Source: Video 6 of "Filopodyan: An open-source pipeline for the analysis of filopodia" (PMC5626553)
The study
The authors wrote image-analysis software that outlines and tracks filopodia in time-lapse movies and measures fluorescence at their tips and bases. They apply it to the actin regulators ENA and VASP in neuronal growth cones.

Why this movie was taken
It is one of the recordings used to measure VASP at the cell edge around the time new filopodia form. It shows the growth cone of a Xenopus laevis retinal ganglion cell axon, from a cultured embryonic eye explant, expressing mNeonGreen-VASP and the membrane marker GAP-RFP. Left: merge, GAP-RFP red and VASP apparently cyan; right: VASP alone. Software overlays (colours as in the paper's figures): magenta, growth cone body boundary; cyan, tracked filopodium; green, tip; yellow/orange, base, or the predicted base position before a filopodium is detected. Numbers appear to be track labels; not every filopodium is outlined. Single plane, HILO illumination, one frame every 2 s, clock in min:s (00:00 to 03:58). The scale bar length is not stated for the movie.

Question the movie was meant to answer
Where is VASP in the growth cone, and does its signal at the edge change around the time filopodia form?

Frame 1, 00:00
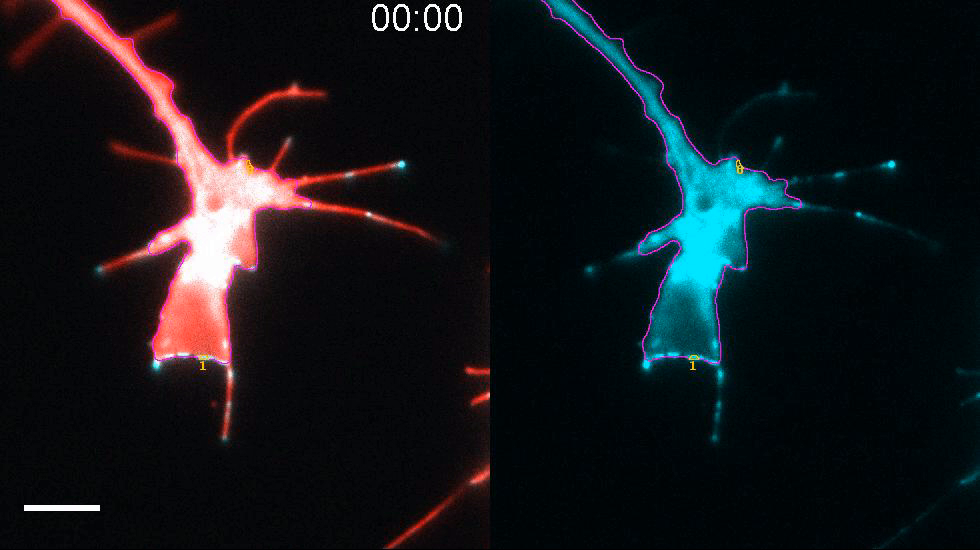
The growth cone is the motile tip of this retinal ganglion cell axon, which enters from behind and ends in a thick central body, a thin fan-like veil and several filopodia. In growth cones generally, actin filaments assemble at the membrane and flow rearward, forming a branched network in the veil and parallel bundles in filopodia. Filopodia sample the surroundings and help steer the axon. VASP, a tetramer, binds growing barbed ends, adds actin from profilin-actin and slows capping, so clusters of it at the membrane could favour filopodium initiation or elongation. The experiment asks whether its signal at the edge changes around the time a filopodium forms; predicted bases mark two sites with no detected filopodium yet, one on the veil's front.

The cone is already spread and exploring. VASP lines the veil's front in a broken row of foci, with a strong cluster at one corner that may cap a very short protrusion, while a filopodium extends from the other. Several filopodia carry VASP at their tips, and some also along their shafts, but the curved one has little, so enrichment varies. The intense VASP signal in the central body probably reflects soluble protein in thick cytoplasm, since the membrane marker is bright there too. One frame cannot show which filopodia are growing.

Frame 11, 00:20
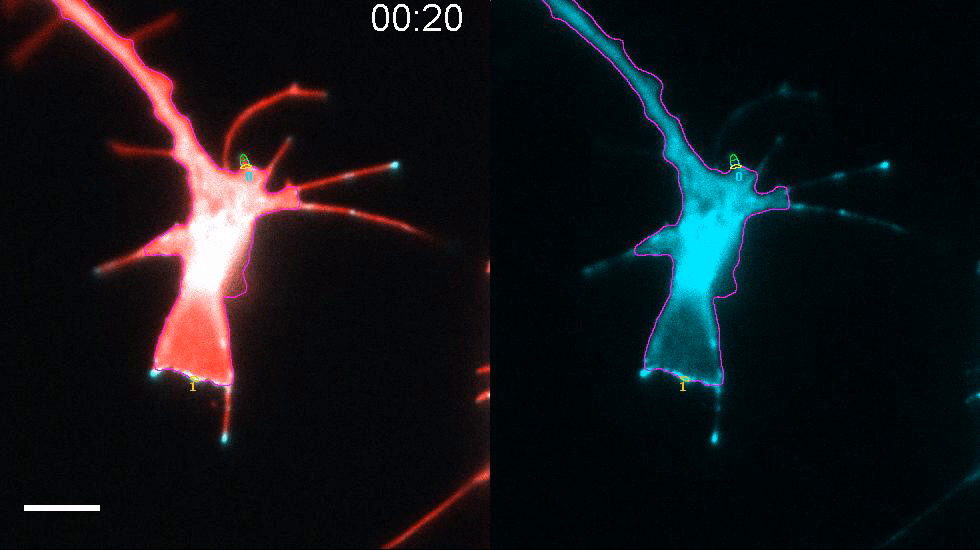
The veil is advancing by actin assembly along its front, probably from many filaments pushing the membrane together. Over 20 s the front moves outward steadily, more on the side bearing the leading filopodium, and VASP travels with it as a broken row of foci. This fits VASP staying at growing barbed ends, though its presence does not prove it drives the advance. The leading filopodium's tip barely moves, so its exposed shaft shortens because the veil advances along its base; its tip VASP brightens without visible elongation.

A filopodium is first detected near the axon neck at 00:14, from a bump already present at the start. It remains a stub with no obvious strong VASP focus, although its outline and the bright body could hide one. The front's marked site has not yet produced a filopodium.

Elsewhere, veil fills the notch beside one lateral protrusion, while the opposite side veil loses its membrane signal, probably by retracting or lifting from the illuminated plane. A VASP focus along a long filopodium moves toward the body, possibly with rearward actin flow.

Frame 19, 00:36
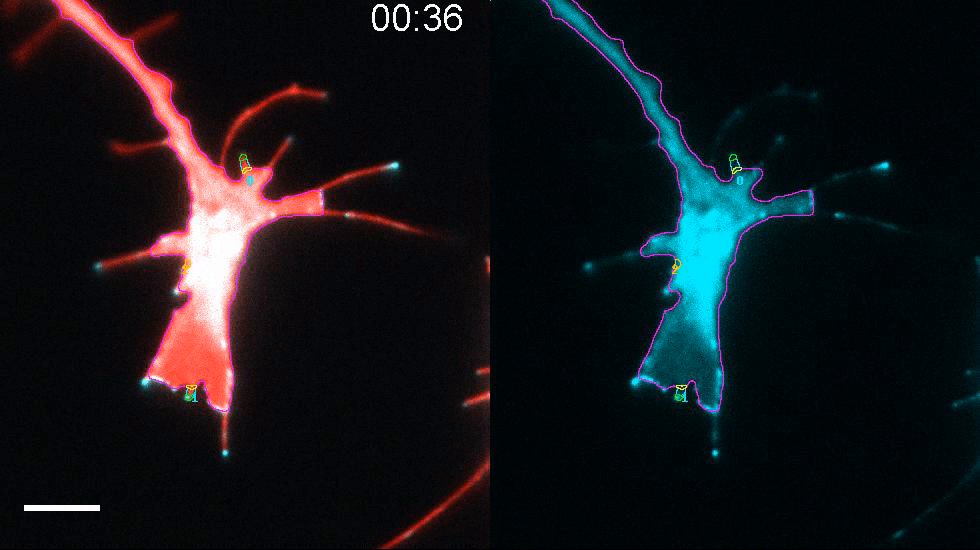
The front's marked site has now become a filopodium, apparently because a VASP-lined patch of membrane keeps advancing while the veil beside it stalls. From about 00:24 a notch opens between this patch and the leading filopodium's corner; the notch floor stays near the old front while both sides move out, and the software detects the filopodium at 00:30. VASP lined this stretch beforehand and a focus sits at the patch's tip by 00:26 to 00:28, consistent with a role in initiation, but neighbouring foci have not all made filopodia.

The leading filopodium extends slowly from about 00:28, yet its tip VASP is about a third weaker than at 00:20, so brightness does not simply track growth. The veil gains more ground over the interval, so the exposed shaft still shortens.

Between the two long lateral filopodia, a web of veil starts to advance at about 00:24, and VASP builds up along its rim as it moves, reaching more than twice the level just behind the rim by 00:32 before weakening. Protrusion and VASP recruitment thus begin almost together here.

On the flank whose veil had faded, a short VASP-tipped protrusion appears by 00:24 and is gone by 00:36, probably reabsorbed. The opposite flank gains a small VASP-tipped projection near a newly predicted base.

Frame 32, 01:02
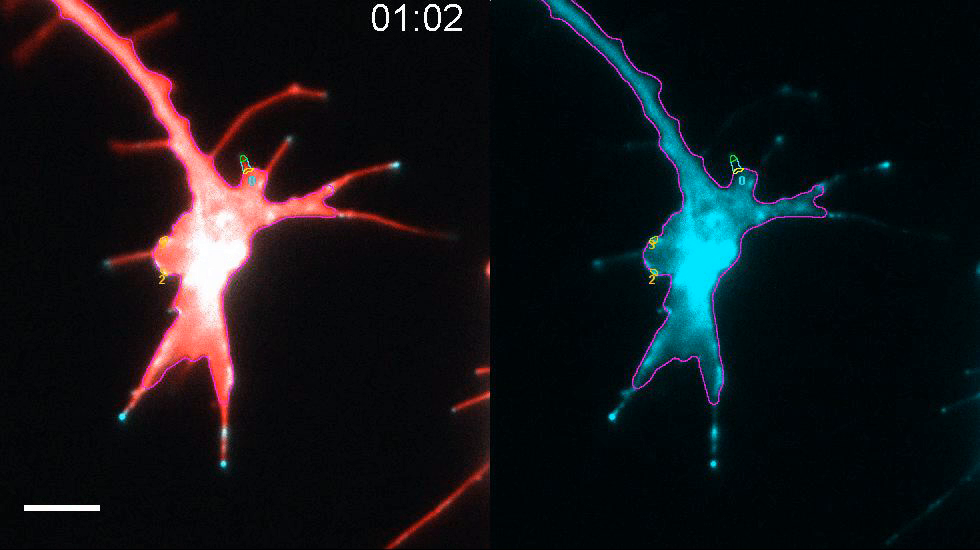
The leading veil switches from advance to withdrawal, probably because rearward flow and contraction now outpace actin assembly. The middle of its front recedes from about 00:38 and the leading filopodium's corner follows from about 00:44, leaving a cleft flanked by two prongs, and most of the VASP row is lost by 00:48. This links VASP to active edges without showing which change comes first.

The front's new filopodium proves short-lived: its exposed shaft lengthens mainly because the veil behind it withdraws, its tip VASP blurs and fades, and by 00:54 only a faint shaft remains, probably lifting out of plane. The strong VASP cluster at the veil's corner stays concentrated and moves outward, so the corner becomes a filopodium.

The leading filopodium extends until 00:48, then its tip snaps back within 2 s; at the same moment its tip VASP draws out into a streak and a bright VASP focus appears on the shaft and stays put while the tip resumes growth. A sudden loss of grip at the tip could explain this, but nothing here reports adhesion.

On the flank, the small VASP-tipped projection lengthens into a thin filopodium by about 00:46 and is almost reabsorbed by 01:02 with its VASP tip still visible, so tip VASP does not guarantee survival. Veil spreads around the neighbouring filopodium near two predicted bases. The web between the lateral filopodia advances until about 00:42 without its VASP row, then splits.

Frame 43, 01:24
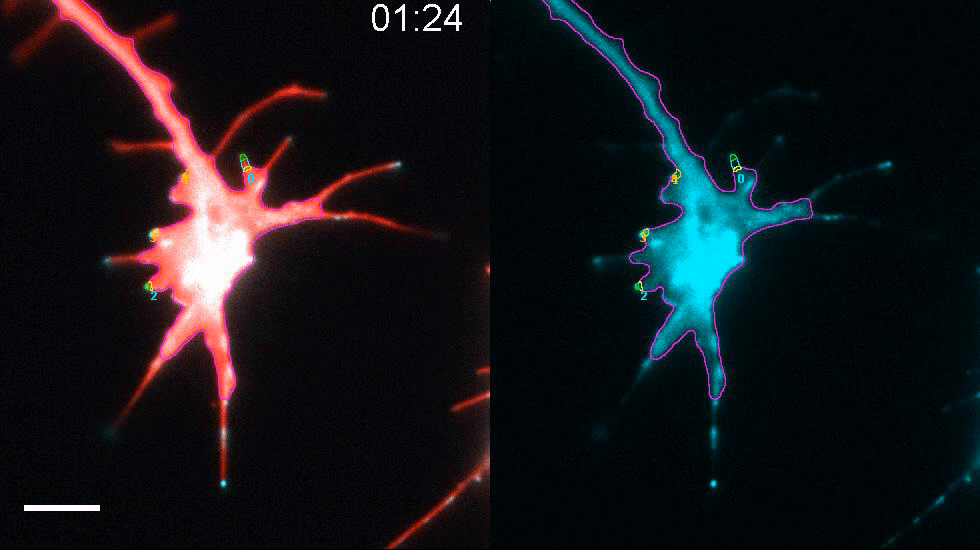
The growth cone is redistributing protrusion from its front to its flank. The front veil keeps withdrawing, deepening the cleft between its two prongs, while the flank veil near the axon neck advances and breaks into VASP-lined fingers. At one predicted base there, whose rim carried only modest VASP, a bump is detected as a filopodium at 01:08; a distinct VASP cap is clear by 01:10 to 01:12 as it moves outward, so here the strong cluster shows with or just after detection. The other predicted base on this lobe carries a VASP focus by 01:24 and projects, still undetected. Nearer the neck, another VASP-edged lobe grows from about 01:12. Notches between these points suggest that protrusion persists locally where VASP clusters, although cluster and protrusion advance together, so the order remains unclear.

The leading filopodium lengthens with a bright VASP tip, while its shaft focus stays nearly still, perhaps held by slow actin flow or an adhesion. The corner filopodium also extends, but its tip VASP fades from about 01:10; because the tip blurs too, lifting out of plane probably contributes. The web between the lateral filopodia retracts slightly.

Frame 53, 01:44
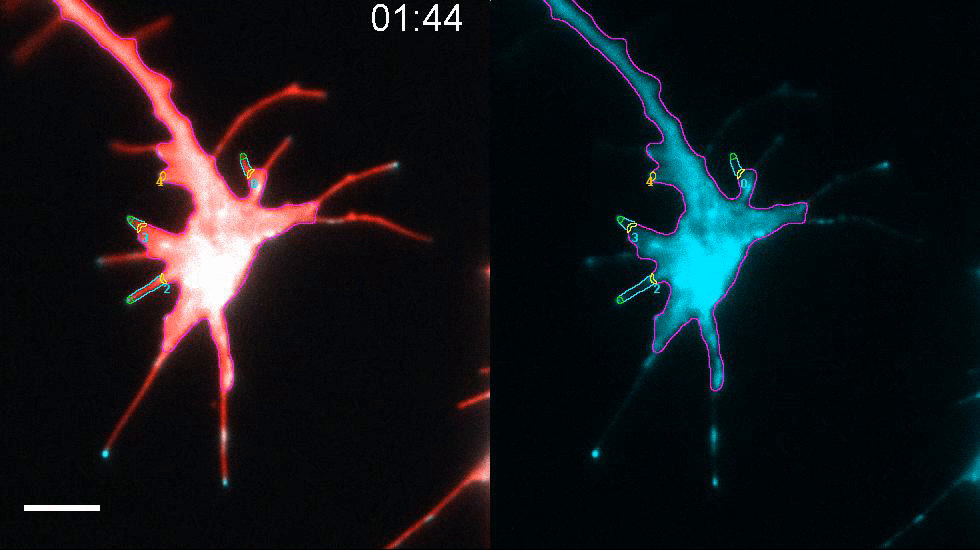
The flank's VASP-capped points are becoming true filopodia, through tip extension combined with withdrawal of the veil between them. The already detected bump lengthens quickest until about 01:38, then slows; its tip advances while its base recedes, so shaft length overstates tip growth. Its neighbour is detected at 01:32, after a clear VASP focus had capped that site since about 01:24, and extends more gradually. The first filopodium's tip VASP drops sharply between 01:34 and 01:40, just as its growth slows; the neighbour's tip dims less and keeps a visible focus while it extends. Part of the drop could be tilt out of plane, but the pattern fits a cluster that accompanies active extension.

The corner filopodium's tip sharpens and brightens in VASP from about 01:34, supporting the earlier view that its fading was largely focal; it now sits slightly farther out. The leading filopodium extends until about 01:32, then pulls back by 01:36 as its tip VASP weakens and draws out behind the tip, and it stalls while the shaft focus stays put.

Near the neck, the VASP-edged lobe shifts toward the axon and forms points, carrying its predicted base outward, still undetected as a filopodium. Veil also fills the corner prong's outer side, and the body's sideways bulge smooths away.

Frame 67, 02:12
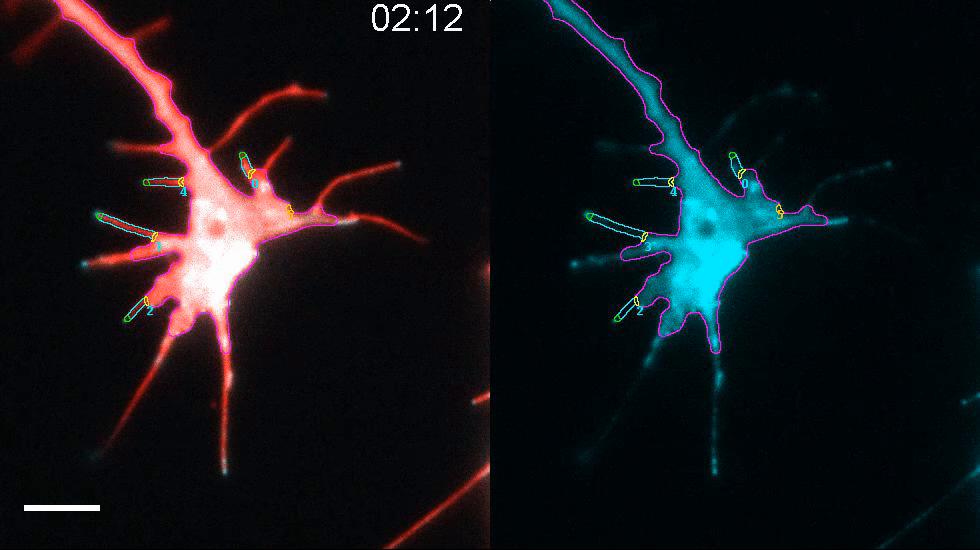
The flank filopodia now take different courses, because each depends on its own balance of tip assembly, rearward flow and veil movement. Near the neck, the predicted base becomes a filopodium at 01:46 with no distinct VASP focus there beforehand; its tip advances modestly while the lobe behind withdraws, exposing most of the shaft. The next one extends steadily and keeps a modest VASP focus just beyond its outlined tip, so its growth is not VASP-free. Between the tracked filopodia, from about 01:50 a narrow tongue of veil with VASP at its leading end advances along the older untracked filopodium and nearly reaches its tip by 02:06; that filopodium then lengthens, its VASP tip brightening by 02:12. Material delivered by the tongue could help, though this is a guess. The third tracked filopodium barely changes reach, but from about 01:58 fresh veil spreads along its base and shortens the exposed shaft.

The front keeps weakening: the corner prong's veil shrinks back, and the leading filopodium, still extended at 02:04, snaps back within 2 s, its tip VASP turning from a round spot into a dimmer streak with fainter foci along the shaft. The corner filopodium's tip fades and blurs again in both signals, probably lifting out of plane. A new predicted base appears on the lateral web, with no filopodium there yet.

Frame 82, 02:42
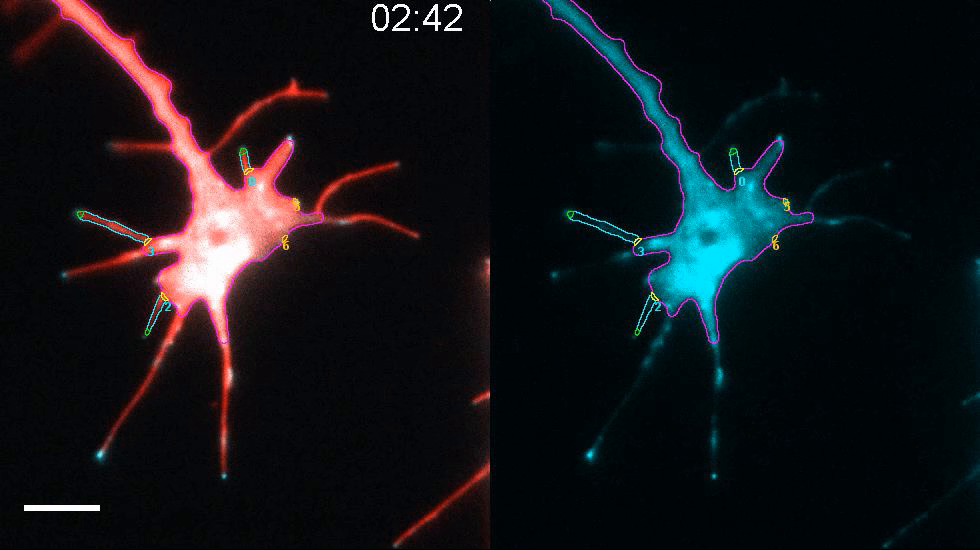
The growth cone is shifting protrusion toward the side of the lateral filopodia. Veil first spreads along one short filopodium there, with VASP foci dotting its rim by 02:28 to 02:32, then withdraws around it by 02:42, leaving a thick, VASP-tipped finger. On the body's edge nearby, a VASP-capped bump visible by 02:22 lengthens into a stub; its cap dims by 02:36, and from 02:38 spreading veil absorbs it. VASP clusters thus mark protrusions of different fates, rather than committing each to become a filopodium. Both predicted bases here remain undetected, although one sits on a bump moving outward.

On the opposite flank, the tracked filopodium at the neck retracts and is gone by 02:42, probably because rearward flow outpaces tip assembly, while the next filopodium and its VASP-tipped neighbour extend. The third fades, swings toward the front and is redetected, most likely after tilting out of plane. The corner filopodium's tip returns bright in nearly the same place, confirming focal fading; the leading filopodium barely re-extends.

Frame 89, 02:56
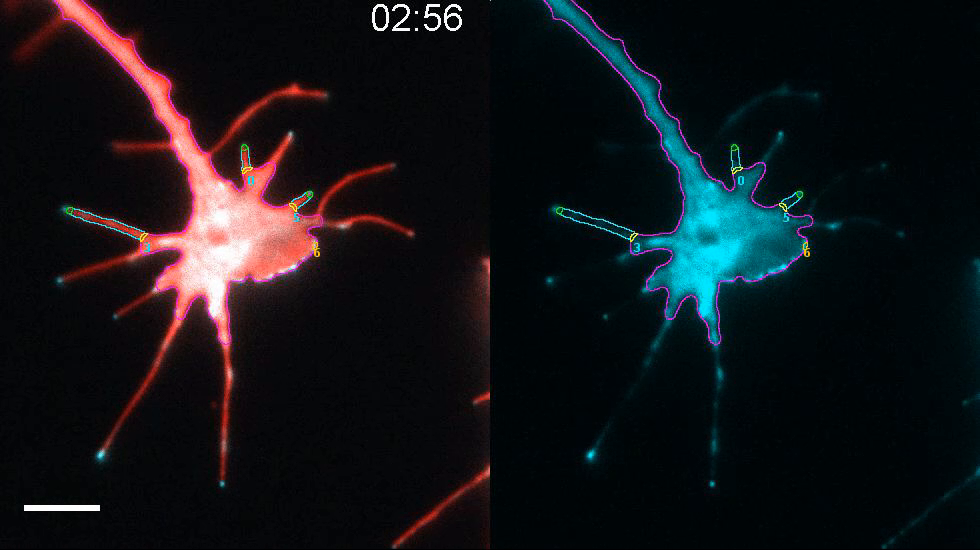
The growth cone launches a new veil on the body's side between the leading filopodium and the lateral filopodia, probably as branched actin assembles against the membrane there. The veil bulges out by 02:46, first nearest the leading filopodium, then spreads toward the lateral web by 02:52. VASP foci appear along its rim by about 02:48 and by 02:56 form a beaded row, while the thin interior stays dim. That contrast fits recruitment to the edge better than cytoplasmic thickness. The veil's membrane edge is also faint and soft at first and sharpens over the same seconds, so it probably settled into the illuminated plane, and the foci could have been there before they became visible. The veil carries one predicted base outward, still undetected.

The other predicted base becomes a filopodium at 02:44; its tip advances while its base stays nearly put, so this is true elongation. The thick VASP-tipped finger thins mainly because veil withdraws down it.

On the opposite flank, the tracked filopodium extends. The third swings abruptly toward the neck by 02:56, too fast for assembly alone, so its shaft probably pivoted. The leading filopodium extends slightly, keeping its tip VASP.

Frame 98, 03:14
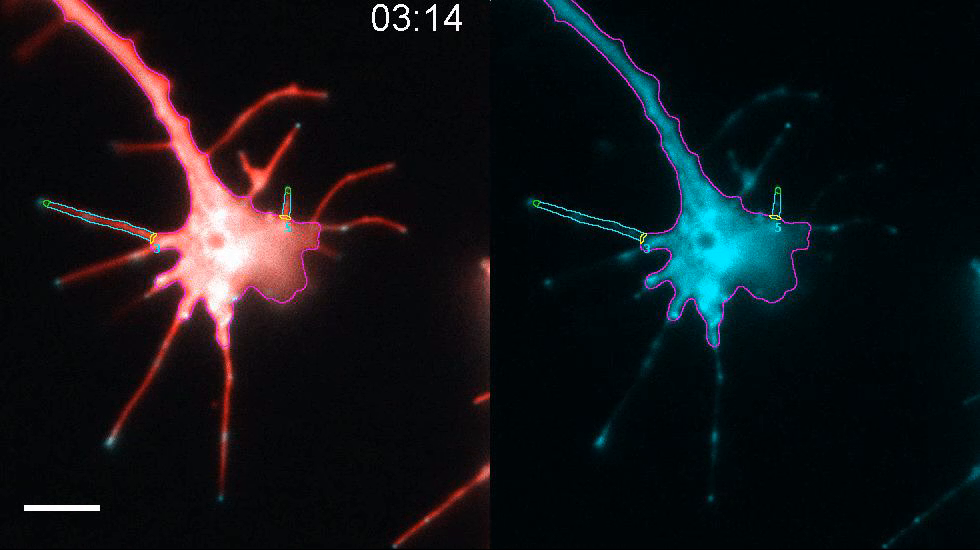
The new veil's marked site now makes a filopodium, probably as local VASP-rich actin assembly outruns the veil beside it. A VASP focus next to the site from about 02:58 precedes detection at 03:04, and VASP rides the tip outward as the shaft lengthens to 03:12; by 03:14 only a faint shaft remains. The veil keeps advancing toward the front, but its beaded VASP row thins by 03:08 and is largely lost by 03:12. Its membrane edge softens sharply by 03:14, so it has probably lifted out of plane, and neither this VASP loss nor the filopodium's fading can be read as simple dissociation or retraction.

Among the older filopodia, the corner one starts to retract while its tip is still bright in VASP, so a bright tip does not guarantee growth. The leading one extends with a dimming tip, but its membrane signal dims and blurs there too, so tilt out of plane explains at least part of that loss. On the flank, the tracked filopodium extends steadily and keeps a modest VASP spot just beyond its outlined tip.

Near the lateral filopodia, veil withdraws until two filopodia share one narrow stalk with VASP at the fork. The neighbouring filopodium pivots toward the axon while lengthening.

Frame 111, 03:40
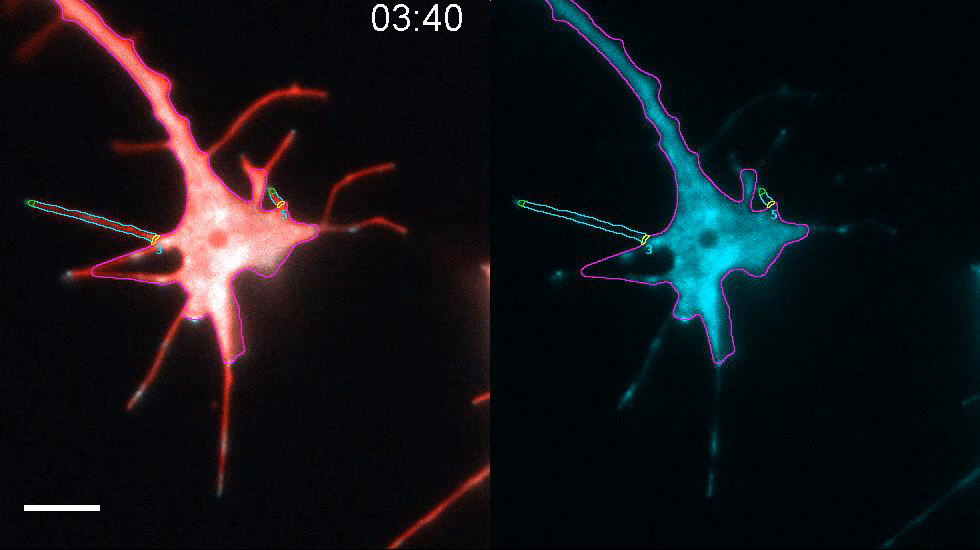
The growth cone is collapsing its side veil and rebuilding protrusion at the front, probably as rearward flow wins in one place and actin assembly in the other. From 03:16 to 03:26 the side veil only seems to shrink: a faint haze of membrane still fills its former area outside the drawn outline, so most of it has lifted out of the illuminated plane. It comes back into view at 03:28, already narrowing to a prong, and truly withdraws from about 03:30, almost into the body by 03:40. Meanwhile fresh veil thickens the leading filopodium's base, and the notch beside the corner filopodium fills. VASP forms spots on that rim by 03:32 and a short continuous line by 03:36 to 03:40, linking it again to a renewed edge, though not showing that it comes first.

The corner filopodium retracts, fastest between 03:22 and 03:28, and its VASP weakens and lies behind the tip rather than capping it. The leading filopodium reaches its farthest point at about 03:26, then its tip snaps back within 2 s and sharpens with its VASP drawn into a short streak. The tracked flank filopodium extends. Its two neighbours converge by 03:32, the lower having swung back into focus; the dark gap between them is not veil, despite being outlined as body. The lateral tracked filopodium bends toward the axon and loses exposed length, partly because its base moves outward.

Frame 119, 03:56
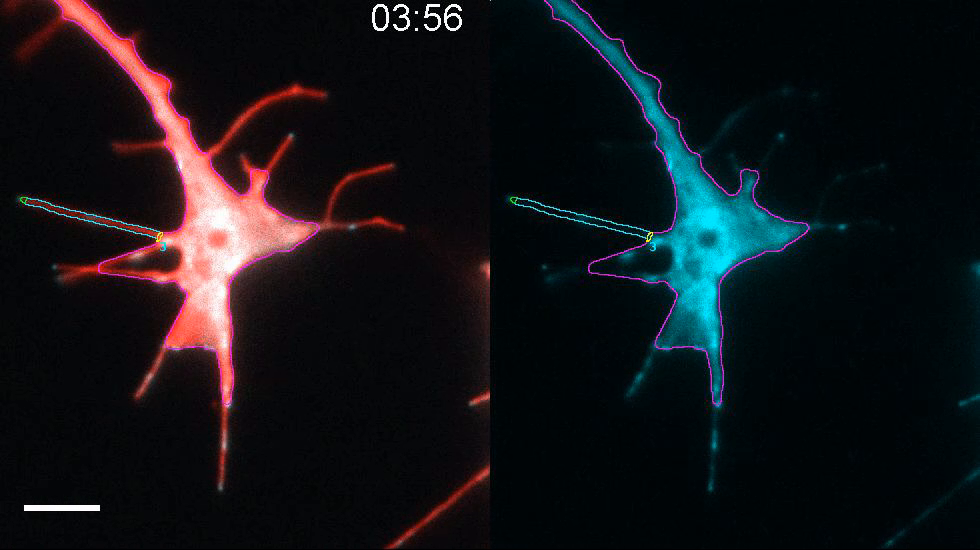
The growth cone is rebuilding its leading veil, probably by actin assembly along the whole gap between the corner and leading filopodia. The front advances steadily from 03:40 to 03:56, with VASP travelling at its rim first as a nearly continuous line, then as scattered foci that are weaker by the end. The new veil behind is strong in membrane marker but poor in VASP, so the rim signal reflects local recruitment rather than thickness, and the advance does not need a constantly bright row.

The veil again covers filopodial bases: the corner filopodium retracts, while the leading one's shaft is sheathed by an advancing sleeve, VASP-tipped around 03:48 to 03:50, as its own tip slips back slightly.

The side veil's prong is absorbed. The lateral tracked filopodium folds against the forked stalk at 03:42, and the gap fills by 03:46, ending it by merger. The tracked flank filopodium still creeps outward, and its neighbours' tips now cross. A VASP focus at the neck at 03:56 has no protrusion yet.

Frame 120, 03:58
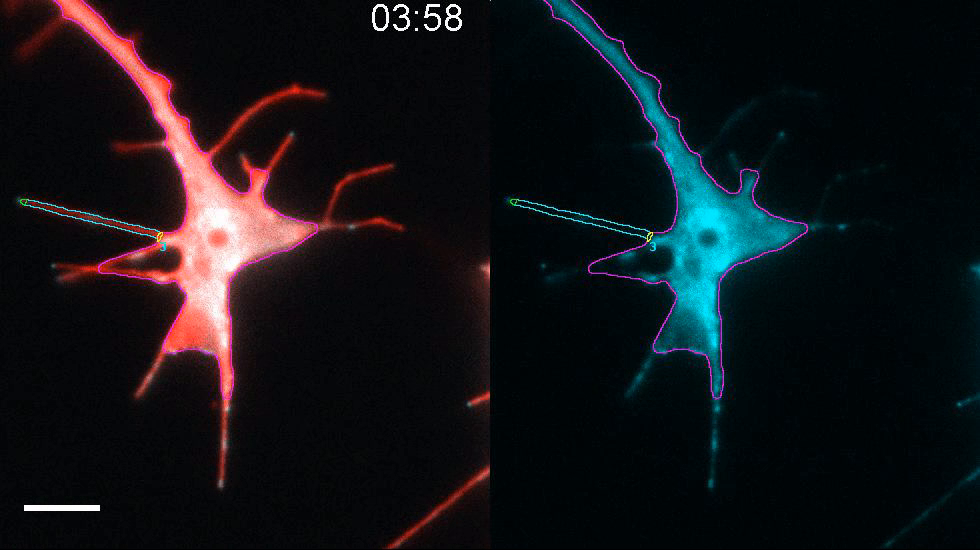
The growth cone is still in the same state of front rebuilding, since little can change in 2 s. The front veil's rim moves outward at about the same pace as in the preceding steps, nearly evenly across its width, with weak VASP foci near both ends. The tracked flank filopodium and the crossed pair beside it keep their reach. The neck's VASP focus has already dimmed without a protrusion, so it was probably a brief cluster or fluctuation rather than a filopodium starting.

Over the whole movie, VASP marks moving veil rims and many tips, and a clear focus lay at three of the seven sites where a new filopodium was detected, 2 to 8 s before detection. At the other four it was modest, appeared with detection or was not distinct. Other foci dispersed or were absorbed, and the neck filopodium extended without a visible VASP tip. That supports local VASP enrichment as an aid to initiation, probably not a sufficient trigger; establishing whether it rises beforehand needs measurements aligned across many filopodia.

